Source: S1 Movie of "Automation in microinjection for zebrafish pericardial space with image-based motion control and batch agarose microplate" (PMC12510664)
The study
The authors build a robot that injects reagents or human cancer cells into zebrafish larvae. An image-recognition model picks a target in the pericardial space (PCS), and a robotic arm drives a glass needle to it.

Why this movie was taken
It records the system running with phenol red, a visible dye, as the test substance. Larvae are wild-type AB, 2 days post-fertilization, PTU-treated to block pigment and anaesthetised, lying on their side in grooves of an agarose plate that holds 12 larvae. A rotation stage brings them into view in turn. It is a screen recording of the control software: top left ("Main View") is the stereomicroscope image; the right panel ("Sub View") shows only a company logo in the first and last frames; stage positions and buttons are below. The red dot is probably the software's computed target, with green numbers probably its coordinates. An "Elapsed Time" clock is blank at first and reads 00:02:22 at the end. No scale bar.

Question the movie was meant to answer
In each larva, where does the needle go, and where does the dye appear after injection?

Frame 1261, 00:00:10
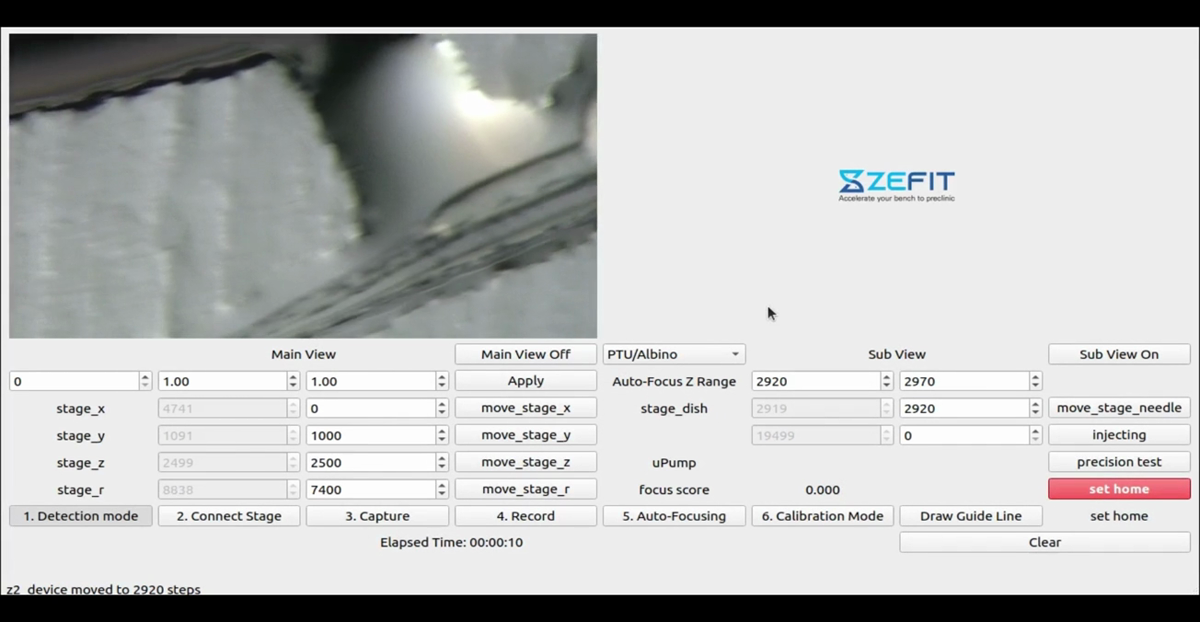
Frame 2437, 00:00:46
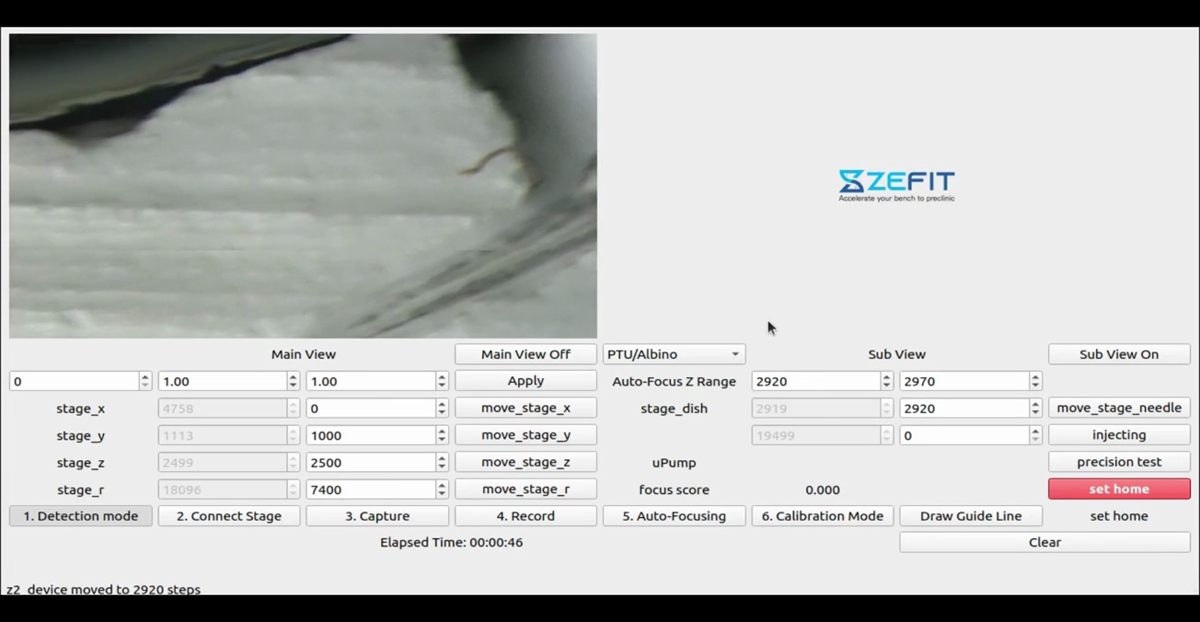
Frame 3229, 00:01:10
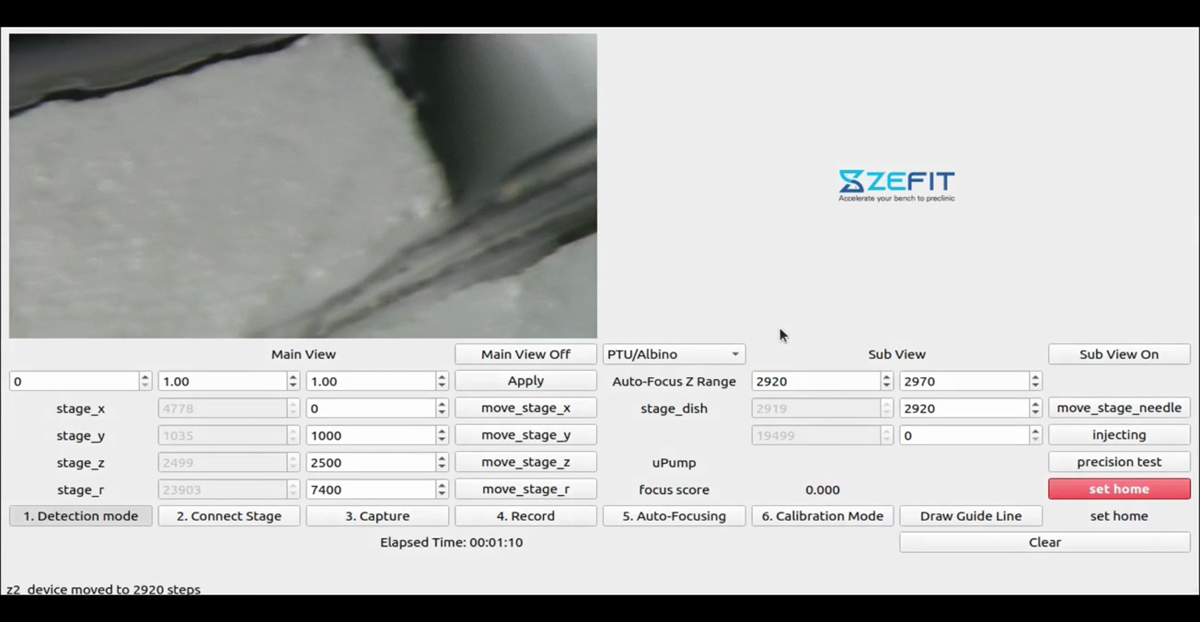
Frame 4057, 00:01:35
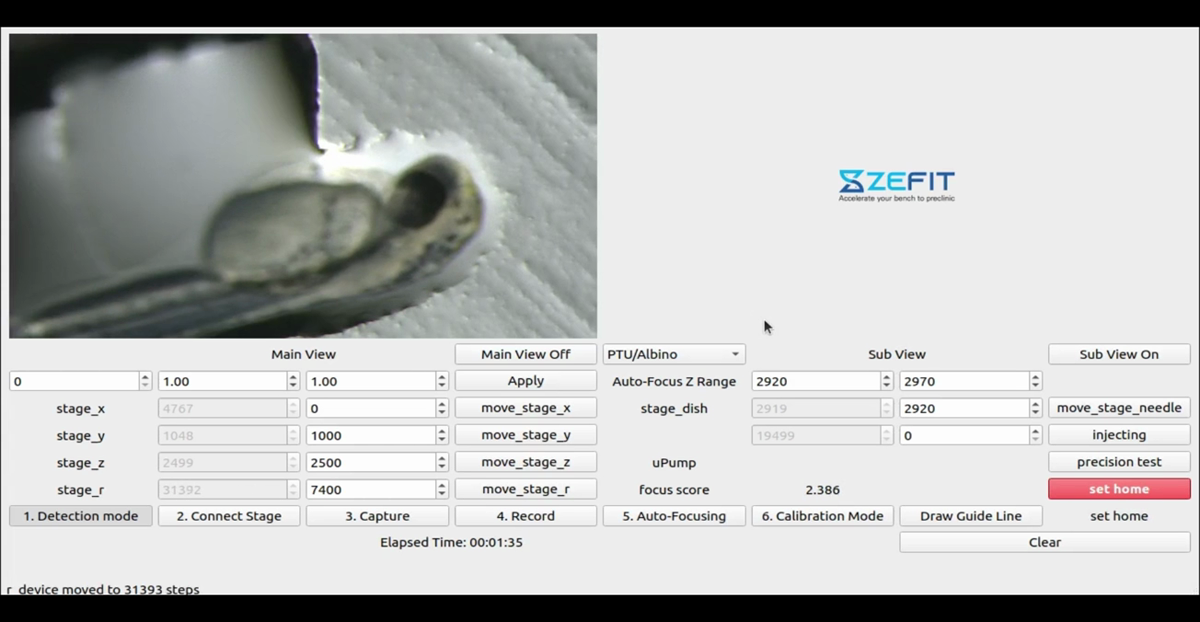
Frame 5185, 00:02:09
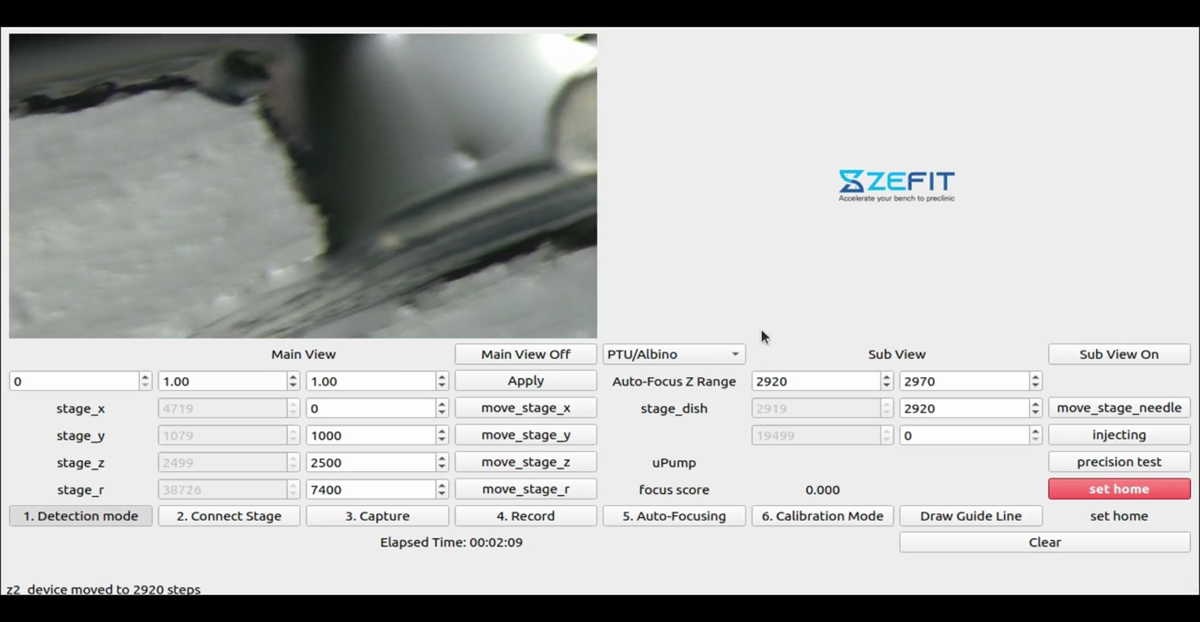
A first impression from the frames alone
Injected phenol red turns from orange to pink in the probable pericardial space, so the dye may act as a pH probe. Seen: the wedge is orange at frame 1131 and clearly pink when the same larva returns about 2 min 15 s later, while yolk and agarose keep their tone. Established: phenol red moves to its red-pink form as pH rises. Inference: the injectate began more acidic and came toward the pH of the cavity fluid. The background treats the dye only as a position marker. Focus differs between frames 1131 and 5653, so the comparison needs a same-focus baseline, such as frame 323.

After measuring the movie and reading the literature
Injected indicator dye turns pink in one larva
Phenol red, a pH-sensitive dye injected beside the heart of a zebrafish larva, is orange at first and pink about two minutes later in the one larva seen twice, most simply because a somewhat acidic injected drop is neutralised by the larva's body fluid.

What is missing comes first. The cause of this colour change cannot be tested here: there is no injectate pH, colour calibration, buffered dye or dead larva, and only one of twelve injected larvae is seen a second time.

Phenol red is yellow when acidic and pink-red when alkaline. A robot injects it beside the heart of zebrafish larvae, and the stage returns to the first larva about 135 s after injection. The first reader saw orange dye become pink. In that one larva it is correct.

The animal is the same: pigment and agarose edge overlay the early frames. The return view is defocused, so I compared it with defocused frames about 3 s after injection, subtracting the uninjected wedge. The ratio of blue to green absorbance fell from 1.38 to 0.57, without overlap between box placements. Green fell by a quarter, blue by two thirds. White balance drifts by up to 4%, but normalised yolk, rim and agarose keep their colour while the wedge changes sign.

Two controls come from the paper's movies. Trypan blue fades but holds its hue in the one larva that returns. One test drop of phenol red in the bath goes from yellow to orange and stays near a ratio of 2.0 for 5 s, never pink, at a similar green absorbance. So thinning is not enough. This drop is matched for concentration, not for time.

Some measurements went against my first reading. The earliest frames, including the reader's frame 1131, lie under a dimming dialog that probably inflates the ratio. A shift within 3 s appears in 12 of 12 larvae without correction, but in 10 of 12, with a median change of only -0.09, in undimmed in-focus frames with tissue subtracted; larva 1 is then flat. The bath drop also shifts early. I therefore draw nothing about larval fluid from the first seconds.

The best explanation is ordinary: a drop on the acid side of the dye's range is mixed into and buffered by larval fluid (about 80%). The spectral basis is known (PMC12650545). Protein binding could contribute. The movie fits a rise in pH but does not demonstrate a pH probe.

The passages read, Fig 11 and S1 Fig treat the dye only as a marker. The nearest paper opened, PMC5450323, shows acidic injection sites in adult zebrafish muscle recovering to blood pH over hours. What is left as new is an uncalibrated colour change in one larva: modest, and mainly a caution for people who inject phenol red.

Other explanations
Dilution alone, ~5%: one species scales blue and green together, but the ratio falls 1.37 to 0.57 with three quarters of the green kept. Channel saturation would make thinning dye yellower, the opposite.
Focus, white balance or dialog dimming, ~2% for the 135 s change: all three are real, and dimming probably inflates the first 1-2 s, but 1231/1241 and 5651/5661 are undimmed, similarly defocused and internally referenced.
Binding to protein or tissue shifting the spectrum or pKa, ~10% as main cause: cannot be separated from pH in RGB.
Leak or exchange with bath, ~3%: E3 is pH 7.0-7.2, with tricaine; bath dye stayed orange for 5 s. Not time-matched to 135 s.
Overlying blood or pigment, <1%: the uninjected wedge is near neutral.
Active acid-base regulation rather than passive buffering is a version of the main reading and cannot be told apart.

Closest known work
Nearest, PMC5450323 (opened): pH microcapsules in adult zebrafish; muscle reads ~6.9 just after injection, then ~7.3 and 7.5 at 100 and 200 min, near blood pH 7.4-7.5; the authors say the injected solution may have caused it. Same: an injection site starts acidic and recovers. Differs: adult muscle, calibrated fluorescent sensor, hours. Left as new: only the uncalibrated colour change of phenol red in 1 larva over ~2 min.
PMC12650545 (opened): phenol red 560/430 ratio as a pH readout in media; same dye and principle, in vitro.
PMC8551382 (opened): larval pericardial injection with rhodamine-dextran marker; no pH readout in the passages read.
PMC2791086 (opened): zebrafish ventricle dye injection; position only.
PMC10825123, PMC13055049 (not opened, listed): automated larval injection.
Searches gave no report of phenol red colour as pH in the larval pericardial space; they cover titles and abstracts only.

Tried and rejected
Difference maps after registration: too sensitive to defocus and movement, used only for identity and sign. Automatic dye mask: picks up brown tissue before injection. First-pass claim of an early shift in 12/12 larvae: not robust; part of it spans the dialog's dimming, and with tissue subtraction on undimmed in-focus frames it is 10/12 with median -0.09. Within dimmed frames alone it falls in 11/12 and within undimmed raw frames in 12/12, so it is not only dimming. Early ratio of 2.23 in larva 1: dropped for the same reason. Late frames of larvae 2-12: none exist. Late bath dye at 5611-5661: too faint to read. S3, S4, S5: no coloured drop visible in the frames viewed.

